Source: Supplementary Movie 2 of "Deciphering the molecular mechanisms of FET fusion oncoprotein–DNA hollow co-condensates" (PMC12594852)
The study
The authors mix a purified fusion oncoprotein, FUS-ERG (FUS low-complexity and RGG domains joined to the DNA-binding domain of ERG), with short double-stranded DNAs in a test-tube system without cells, and examine the protein-DNA droplets by fluorescence microscopy.

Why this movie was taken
It is the two-step time course. 5 µM GFP-tagged FUS-ERG was first allowed to form droplets alone; then 0.6 µM (10 ng/µL) of 25-bp DNA carrying four GGAA repeats, the sequence ERG binds, was gently added. GFP reports the protein and AlexaFluor647 reports the DNA. The movie is a single small colour-overlay panel. The colour key is not stated: green is probably protein and red probably DNA, with yellow where both overlap. Scale bar 3 µm. The experiment was followed for about 90 min after DNA addition, but no clock is printed, and the frame interval and the exact times of the first and last frames are not given.

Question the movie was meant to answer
After the DNA is added, how are DNA and protein distributed in and around the droplets over time, and does droplet organisation change?

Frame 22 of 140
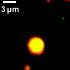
FUS-ERG condenses here without any cell. In other work, tyrosines in the FUS low-complexity domain and arginines in its RGG motifs jointly drive demixing (PMC5927716), so the protein separates into dense droplets. The ERG domain grips GGAA DNA. Each 25-bp duplex carries four such sites, so it could bridge several proteins, although neighbouring sites may be too close to fill together. Even counting every site (about 2.4 µM), protein at 5 µM is in excess. The experiment asks whether DNA arriving at a preformed droplet stays at its surface, mixes in, or reorganises it.

DNA soaks into the main droplet before this frame, assuming the usual protein and DNA channels, which the authors print on their three-dimensional movie. At frames 4–5 FUS-ERG fills the droplet, then about 4.0 µm across, up to the display limit, while DNA is strong outside but only about half as bright in a small central spot, and one flank holds protein with little DNA. Both gaps fill by frames 13–20. The flank gains DNA while its protein edge, if anything, recedes, so uptake there is probably real. The centre is less certain, because the protein outline narrows to 3.4 µm, as it would if the section slid off the droplet's middle. Other bodies pass with protein almost alone, so DNA reaches droplets unevenly. By now both molecules fill the section, with a DNA-dominated rim that saturation or channel offset could exaggerate. The surrounding solution looks dark at this contrast.

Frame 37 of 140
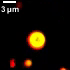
A shortage of both FUS-ERG and DNA comes into view at the middle of the main droplet. Its interior reads evenly saturated at first, then FUS-ERG falls slightly relative to DNA, and late in this interval a small, irregular patch dims in both. Much of this timing is probably optical: the protein outline widens from 3.4 to 3.6 µm, the small neighbour brightens, and two DNA-rich bumps that stood on the rim fade in the same frames, as expected if the section moves back toward the droplet's middle. Near the start of the movie, however, a still wider section showed FUS-ERG filling the centre, so some loss from the core is real and may have begun before it shows here. Protein and DNA may be redistributing toward the periphery, perhaps because DNA-bound FUS-ERG prefers a different arrangement from protein alone, leaving a less dense core. The patch remains far from empty, so it is not yet a demonstrated cavity.

The droplet stays round. The bumps hold fixed positions on its flanks, so they are probably small bodies attached above or below its middle. A neighbouring assembly shows more protein and has its DNA fringe on the same side, strengthening the case that channel offset contributes to the rim.

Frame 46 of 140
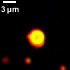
The main droplet's core appears to refill, but probably because the section has drifted off its middle. The central patch is deepest just after the interval begins, then DNA returns to saturation and FUS-ERG recovers most of the way, leaving only a slight deficit of protein. Over the same frames the protein outline narrows from about 3.55 to 3.3 µm and neighbouring assemblies dim. A cut nearer the droplet's cap explains all three, so the refilling is no evidence against hollowing.

At the rim, the two bulges return on the same flanks where they stood before, and both push out the FUS-ERG outline as well as the DNA. Because they come and go with focus and keep their places, they are probably small bodies attached above or below the droplet's middle, not newly captured material. They do not visibly merge with it, which a viscous droplet or a stiffer, DNA-crosslinked surface could explain. Apparently DNA-only bodies that show for a single frame need caution, because movement between channel exposures could separate their two signals.

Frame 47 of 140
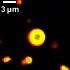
The main droplet now shows a clear shortage of both FUS-ERG and DNA at its core, surrounded by a dense, saturated shell; at the centre protein is about two-thirds and DNA a little over half of the shell's saturated level. Neighbouring assemblies brighten, sharpen or appear together in this single frame, so a focus correction or recording gap is more likely than sudden emptying. The sharper view probably cuts nearer the droplet's middle, because the protein outline widens from 3.3 to 3.7 µm in the same step. A section at least this wide was filled with FUS-ERG near the start of the movie, so redistribution toward the periphery gains support, although the jump hides when it happened.

Within the core, the DNA deficit lies slightly to the side where the outer DNA fringe is thickest. Channel offset would produce both, so the core's two-toned appearance need not mean that protein and DNA have separated. A small round neighbour also has a faintly dimmer centre, hinting that hollowing is shared. DNA-bridged FUS-ERG may be packing into a shell around a dilute core, but residual signal leaves this unproven.

The rim bulges vanish in the same step, as they did at the previous sharp view, so refocusing explains this better than relaxation. The small neighbour has a DNA-rich lobe, possibly docked.

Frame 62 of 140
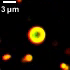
The main droplet keeps thinning at its core, now steadily in both FUS-ERG and DNA. The neighbours' brightness dips and partly recovers while the core goes on darkening, so focus flicker alone explains it poorly, and real redistribution gains support. A low-density region about 1 µm wide is only a few percent of the droplet's volume, so its material could enter the shell or leave without visibly changing the outer size. Probably, DNA-bound FUS-ERG packs better in the shell and draws protein from the core, leaving solvent behind; protein-RNA mixtures can form hollow droplets in other work. The DNA-poor zone has spread toward the DNA-fringed side, beyond what a fixed channel offset readily explains, though dye bleaching remains possible.

The small neighbour's dim centre has faded, weakening my hint of shared hollowing. Its lobe, and a joined pair nearby, stay unrounded, consistent with slow fusion. Briefly, separate protein-only and DNA-only spots appear, probably one body moving between exposures.

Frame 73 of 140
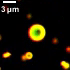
DNA now leaves the main droplet's core faster than FUS-ERG does, and a second droplet shows a similar pattern. The small round neighbour has a dense rim around a dimmer centre. This appears as out-of-focus bodies sharpen early in the interval, so focus revealed it, but it then persists; its fading last time was probably defocus, and shared hollowing regains support. Its centre is close to the resolution limit and far from empty.

In the main droplet, the region below half of full DNA signal grows about threefold in area, to roughly 1.4 µm across, after that focus step, while the matching FUS-ERG region stays near 0.8 µm and the protein dims only slightly. The outer size is almost constant. A gradual change in one molecule more than the other fits slow repacking of DNA into the shell better than one optical jump. Protein outlasts DNA mainly on the DNA-fringed side, with a narrow DNA-richer strip opposite. Channel offset predicts this pairing, but the broader protein-rich zone suggests a wider DNA deficit, unless saturation or bleaching exaggerates it.

The docked lobe and joined pair remain unrounded, suggesting cohesive, slowly relaxing material.

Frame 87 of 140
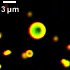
The main droplet keeps hollowing slowly, as FUS-ERG and DNA both thin further in its core while the outer size barely changes. The low-density zone deepens and widens slightly overall, although neighbouring bodies dim midway and then recover, so focus flicker alone does not explain the trend. The small neighbour's centre also ends darker within a clear rim, strengthening the case for shared hollowing, though some of that gain comes with the refocusing.

The DNA-richer strip inside the core fades late in the interval, so DNA is falling there too. The protein-rich zone on the fringed side broadens inward from the shell. DNA loss from the inner shell could do this, but several small bodies also become less DNA-dominated, so dye bleaching or added protein remains possible. Those bodies show DNA displaced to the same side of protein, supporting channel offset as a cause of the rim.

Joined bodies still do not round up, consistent with DNA-bridged material that relaxes slowly.

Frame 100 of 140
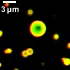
FUS-ERG and DNA now separate more clearly inside the main droplet. The core first holds nearly steady, then loses its remaining DNA-richer side while some FUS-ERG signal returns. A protein-dominated zone now nearly encircles the core, which a sideways channel offset alone cannot explain. DNA may be concentrating in the outer shell, leaving DNA-poor protein inside. However, small bodies brighten, sharpen and become more protein-dominated over the same late frames, so a focus shift, possibly unequal between channels, or DNA bleaching may contribute; the core's apparent protein gain need not be refilling.

The docked lobe proves to be a separate droplet: as it sharpens, it shows its own rim and dim centre, so calling it a DNA-rich lobe was misleading. A third small body, near the main droplet, faintly shows the same form, strengthening the case for shared hollowing. The touching pair keeps two centres and a waist, consistent with cohesive, DNA-bridged shells that fuse slowly, if they are fusing at all.

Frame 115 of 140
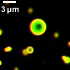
The main droplet keeps a dense FUS-ERG shell around a dilute core, while DNA signal fades outward through that shell. At matched focus, between about frames 106 and 115, DNA midway through the shell falls by roughly a fifth while the bright rim falls by only about a twentieth, with almost no change in outer size. DNA is probably enriched near the surface, where it could bridge FUS-ERG most densely. However, several other bodies also turn more protein-dominated, and the rim is still partly saturated, so dye bleaching could account for some of this without DNA moving.

The protein core's changes are mostly focus. It looks darker and wider whenever small neighbours blur and partly recovers when they sharpen, leaving at most slight further hollowing. Small droplets probably sit below the large one's midplane, so a cut that passes beyond its middle sharpens them while narrowing its outline. DNA in the core behaves differently: it drops by about half over the interval through this focus cycle, so DNA is still being lost there or bleaching.

In the touching pair, one droplet keeps a crisp ring while its partner's dim centre disappears, returns and disappears again. They probably lie at different heights, and their persisting waist shows no completed fusion.

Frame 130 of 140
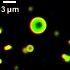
FUS-ERG's hollow arrangement now looks close to settled, and it is shared by droplets of different sizes, while DNA keeps thinning inside the shell. When focus favours the smaller bodies, both droplets of the touching pair show a dense shell around a dimmer centre, and a small body near the main droplet briefly shows the same. Their waist persists, so two hollow droplets are in contact without visibly merging, as expected if DNA-bridged shells relax very slowly.

The main droplet's protein core brightens and darkens with this focus cycle, so its dark, rounder look now is mostly optical. Compared with the earlier moment when neighbours were similarly blurred, it is at most slightly emptier, and the outer size is unchanged. DNA in the core, by contrast, falls almost to background.

The DNA-rich rim has dimmed below saturation, which allows a test: at matched focus the rim loses about a tenth of its DNA signal and the middle of the shell about a third, so the step between them grows slightly. Uniform bleaching would shrink that step, so some net outward shift or inner loss of DNA is likely. Small bodies also shift toward protein, so bleaching probably adds to it, and residual focus differences cannot be excluded.

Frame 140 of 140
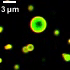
FUS-ERG and DNA end the movie in a stable hollow arrangement, with little real change over this interval. The main droplet keeps its outer size and dense shell. Its DNA forms a ring about 0.7 µm thick around a centre where DNA is at or near background, while FUS-ERG still gives roughly a third of the shell's saturated signal there. The protein-poor core becomes more irregular and slightly narrower as small bodies sharpen, the usual effect of focus, so no further hollowing is evident.

Both droplets of the touching pair now show a shell around a dimmer centre at once, and their waist still separates them. Contact without completed fusion fits cohesive, slowly relaxing shells, but does not prove that they have hardened. At the edge of the field, a lobed assembly looks more tapered, but this shape comes with the focus change, so coalescence is not needed to explain it.

Rim and mid-shell DNA now dim almost in step, as bleaching of a settled pattern would predict. The protein-dominated inner shell remains inside the DNA-rich rim. DNA-bridged FUS-ERG packing into the shell probably explains the hollowing, but residual FUS-ERG signal leaves open whether the core is solvent or dilute protein.

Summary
FUS-ERG forms droplets through tyrosine and arginine contacts known from FUS (PMC5927716), while its ERG domain grips GGAA DNA. Each duplex could bridge several proteins. No clock is printed, so I give frames. At frames 4–5 protein fills a droplet about 4.0 µm wide, while DNA is strong outside but weaker at the centre and on one flank; by frames 13–20 DNA fills both. Saturation hides inner detail, and drift off the droplet's middle exaggerates the central filling. Between frames 22 and 46 the core's dimming, refilling and rim bulges follow focus. By frame 47, refocused, the core is short of both molecules. From frame 47 to 87 it thins gradually at nearly constant outer size, with DNA leaving ahead of protein. By frames 100–115 a protein-dominated inner shell lies inside a DNA-rich rim. Protein is nearly settled from about frame 115, DNA from about 130. A smaller droplet is clearly ringed from about frame 69, its touching partner when in focus, and their waist persists. Probably DNA-bridged FUS-ERG packs into a shell and draws material from the core, but the movie does not show the mechanism.

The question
Mostly answered. DNA first enters the droplet (4–20). Organisation then changes from filled (4–5) to a FUS-ERG shell around a dilute core (47, 73, 115, 140). The early filled section is as wide as the later hollow ones, so focus alone does not explain the hollowing, and droplets of different sizes share it. DNA ends in a ring about 0.7 µm thick with almost none at the centre, where protein remains. At matched focus from 115 to 130 the mid-shell loses DNA faster than the rim, and their difference grows slightly, which uniform bleaching would not produce. Some bleaching, channel offset and focus change remain. The channel assignment matches the labels on the authors' three-dimensional movie. The surrounding solution looks dark, so dilute molecules cannot be measured. Without a droplet lacking DNA, or given DNA without GGAA, the movie cannot show that specific binding causes hollowing.

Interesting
DNA and protein hollow out unequally. The region below half signal is about 1.4 µm wide for DNA and 0.8 µm for protein at frame 73, and about 2.6 and 1.0 µm at frame 140. DNA may pack at the surface while DNA-poor protein lines the inside. Moderate confidence, because protein stays saturated and DNA bleaches somewhat; test with unsaturated z-stacks and swapped dyes.

Small bodies shift from DNA-dominated (frame 47) to protein-richer (140). Their protein gains mostly follow refocusing, so recruitment of FUS-ERG is a guess. High confidence in the shift, low in recruitment; test with bleaching controls and calibrated intensities.

The touching droplets keep their waist from frame 73 to 140. DNA-bridged shells may resist fusion, or the droplets may only be held together on the glass. Moderate confidence that they do not complete fusion, low about why; test with optical tweezers and photobleaching recovery, comparing DNAs with different GGAA repeat numbers or scrambled sites.

